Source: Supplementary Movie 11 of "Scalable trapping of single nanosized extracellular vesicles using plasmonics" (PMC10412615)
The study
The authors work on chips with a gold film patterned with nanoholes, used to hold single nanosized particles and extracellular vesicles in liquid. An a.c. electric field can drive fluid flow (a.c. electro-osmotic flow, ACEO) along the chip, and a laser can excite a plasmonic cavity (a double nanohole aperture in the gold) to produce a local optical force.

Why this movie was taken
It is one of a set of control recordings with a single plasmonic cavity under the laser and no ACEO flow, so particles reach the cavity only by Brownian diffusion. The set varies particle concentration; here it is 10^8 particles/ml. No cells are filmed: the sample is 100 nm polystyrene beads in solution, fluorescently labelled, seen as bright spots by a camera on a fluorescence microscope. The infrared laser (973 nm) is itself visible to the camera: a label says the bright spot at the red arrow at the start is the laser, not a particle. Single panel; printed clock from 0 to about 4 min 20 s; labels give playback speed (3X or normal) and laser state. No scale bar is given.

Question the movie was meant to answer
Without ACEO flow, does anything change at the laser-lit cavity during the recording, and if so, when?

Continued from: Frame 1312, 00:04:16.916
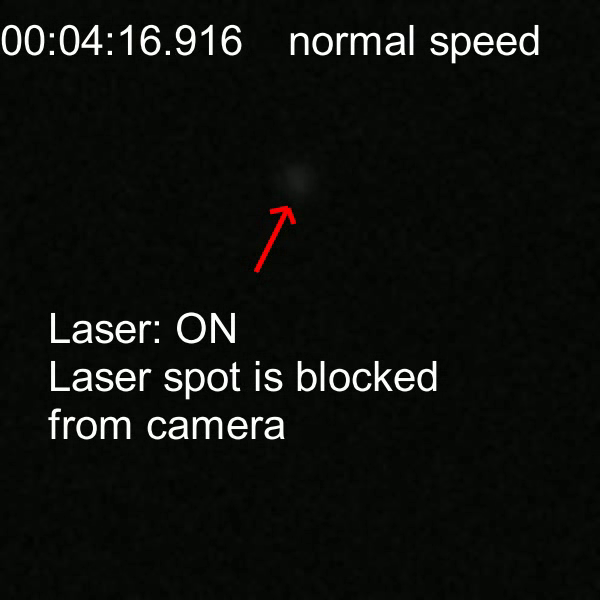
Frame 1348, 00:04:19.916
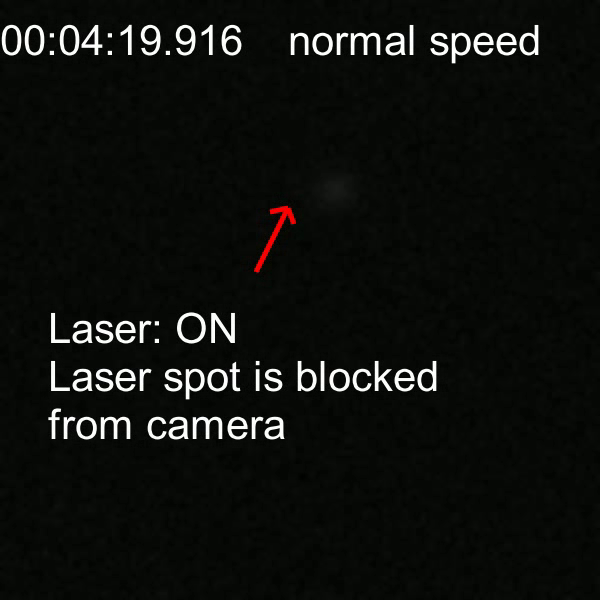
The bead has probably just left the double nanohole, after being held for about 36 s. It stayed at the cavity until about 4 min 19.2 s, shifted slightly by 4 min 19.4 s, and by 4 min 19.9 s lies clearly to one side, with the cavity site dark. That fits a freed bead wandering off by Brownian motion. Its peak is lower and its blur slightly wider, while its total fluorescence is unchanged, so it is probably leaving the focal plane rather than bleaching. A stage shift alone would move the spot without blurring it, although nothing else in view marks the gold.

Departure makes permanent sticking, which I had left open, less likely, and favours an optical hold. Its cause is unsettled. The label still says the laser is on, which would mean thermal escape, making 36 s one sample of the trap's random holding time. If the laser was instead switched off before the label changed, 36 s is only a minimum.

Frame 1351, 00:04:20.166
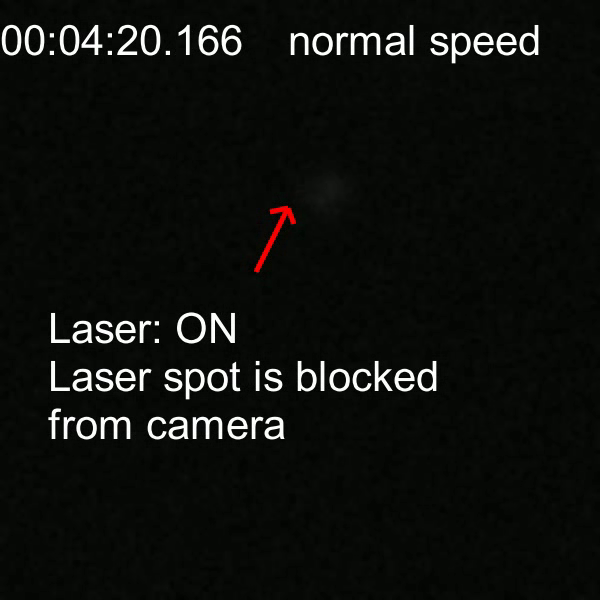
The bead has probably stayed loose beside the double nanohole, wandering rather than being recaptured. Over 0.25 s its faint blur moves slightly back toward the cavity and spreads a little, but it does not settle at the site where it was held. A reversal like this fits Brownian motion better than steady flow carrying it away, though two positions are few. The wider blur, with the same total fluorescence, suggests it is also rising from the gold, which a moving stage would not explain by itself.

A free bead would typically move about 2 µm along the gold in this time. Without a scale bar I cannot check that, and the shift is only part of the blur's own width. Hindered diffusion close to the gold could keep the step small, while a weakly held bead could look similar, so release remains probable rather than proven.

The label still says the laser is on, leaving thermal escape or an unlabelled switch-off open. Without ACEO, then, the movie shows a single capture after about 3 min 43 s, held for about 36 s.

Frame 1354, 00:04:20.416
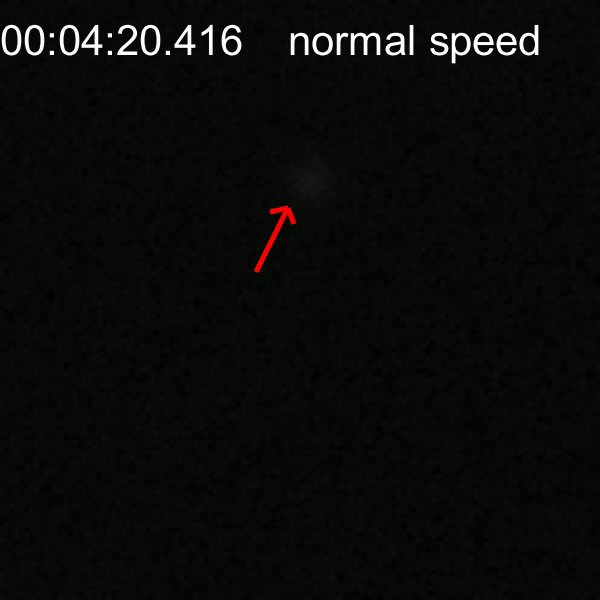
The bead is probably still diffusing free and has wandered back almost onto the double nanohole. In this 0.25 s its centre returns to within about half a blur width of where it was held, so its light overlaps the cavity and the site is no longer dark. The spot is broader and lower in peak than while it was held, and still off-centre, so it looks like a bead passing above or beside the gap rather than a recapture. With the earlier positions, the path now changes direction repeatedly, which fits Brownian motion better than a steady current or simple stage drift. The bead's short steps may reflect hindered diffusion near the gold.

The "Laser: ON" label has now disappeared, about a second after the bead began to leave. No label says the laser is off, but the likeliest reading is that it was switched off around the release and the caption lagged slightly. I had left thermal escape and switch-off equally open; switch-off is now favoured, not proven. If so, the bead left because the optical pull ended, which argues against sticking and makes 36 s a minimum holding time, not a measure of the trap's depth.

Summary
The excited double nanohole squeezes laser light into its gap, which should pull in and hold a bead only within a few hundred nanometres. Without ACEO, Brownian motion must bring the bead that close, so scarce supply probably set the wait. The cavity showed only laser glow for the first 10 s. From 10.5 s that light was blocked from the camera, and the site stayed dark for over three minutes, although free beads probably passed through the view at about 37–46 s and 1 min 49 s to 2 min 8 s without being caught.

A bead appeared beside the cavity at about 3 min 40.5 s, wandered back and forth across it, and was held from about 3 min 43.1 s. It stayed about 36 s at one place with steady fluorescence. It began to leave at about 4 min 19.3 s, came back almost over the cavity at 4 min 20.4 s without settling, then moved off and blurred until the movie ends at 4 min 23.2 s. The "Laser: ON" label vanished about a second after the departure began, so the optical hold probably ended with the laser, although the movie has no "off" label.

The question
Yes: the cavity gained a single bead at about 3 min 43 s and lost it at about 4 min 19 s. The site is dark at 1 min 36 s, occupied at 3 min 48.4 s, and the spot is broader and displaced at 4 min 20.4 s. At 0 and 7.5 s the glow is laser light; a held bead would have added roughly 40% to it if the camera settings were the same, and no such step occurred.

It answers why only partly. The erratic approach was visible and fits diffusion, but one capture cannot give a rate or show that ACEO would be faster. Companion movies fit supply by diffusion: at 10^9 beads/ml a lit cavity caught a bead at about 39 s, and captions at 10^5 report none in an hour. In the 10^9 movie the bead also leaves as the laser label vanishes, which supports a switch-off here, although here the bead moves first, so thermal escape is not excluded.

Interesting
First, the bead's steps on the way in had about four times the mean square of its steps on the way out, and it stayed within about two and a half blur widths of the cavity for nearly 4 s after release. It may have moved more slowly close to the gold, or been driven by laser heating or the optical force on approach. Confidence is low, with only 5 and 14 steps. Calibrated tracking in depth, synchronised with laser power, would test this.

Second, the held bead's total fluorescence changed by less than about 3% over 36 s. Bleaching was therefore mild, with moderate confidence, though this says little about heat damage. Repeating with vesicles carrying a membrane dye and a leakage reporter would test whether cargo survives.

Third, the bead seen from 1 min 49 s probably drifted above the lit cavity out of focus, then came into focus elsewhere, without capture. Missing so small a target resembles a vesicle passing a cell without meeting a receptor. Confidence that it was a bead is good, but its height is unknown. Focal stacks would show how close passes must be to end in capture.

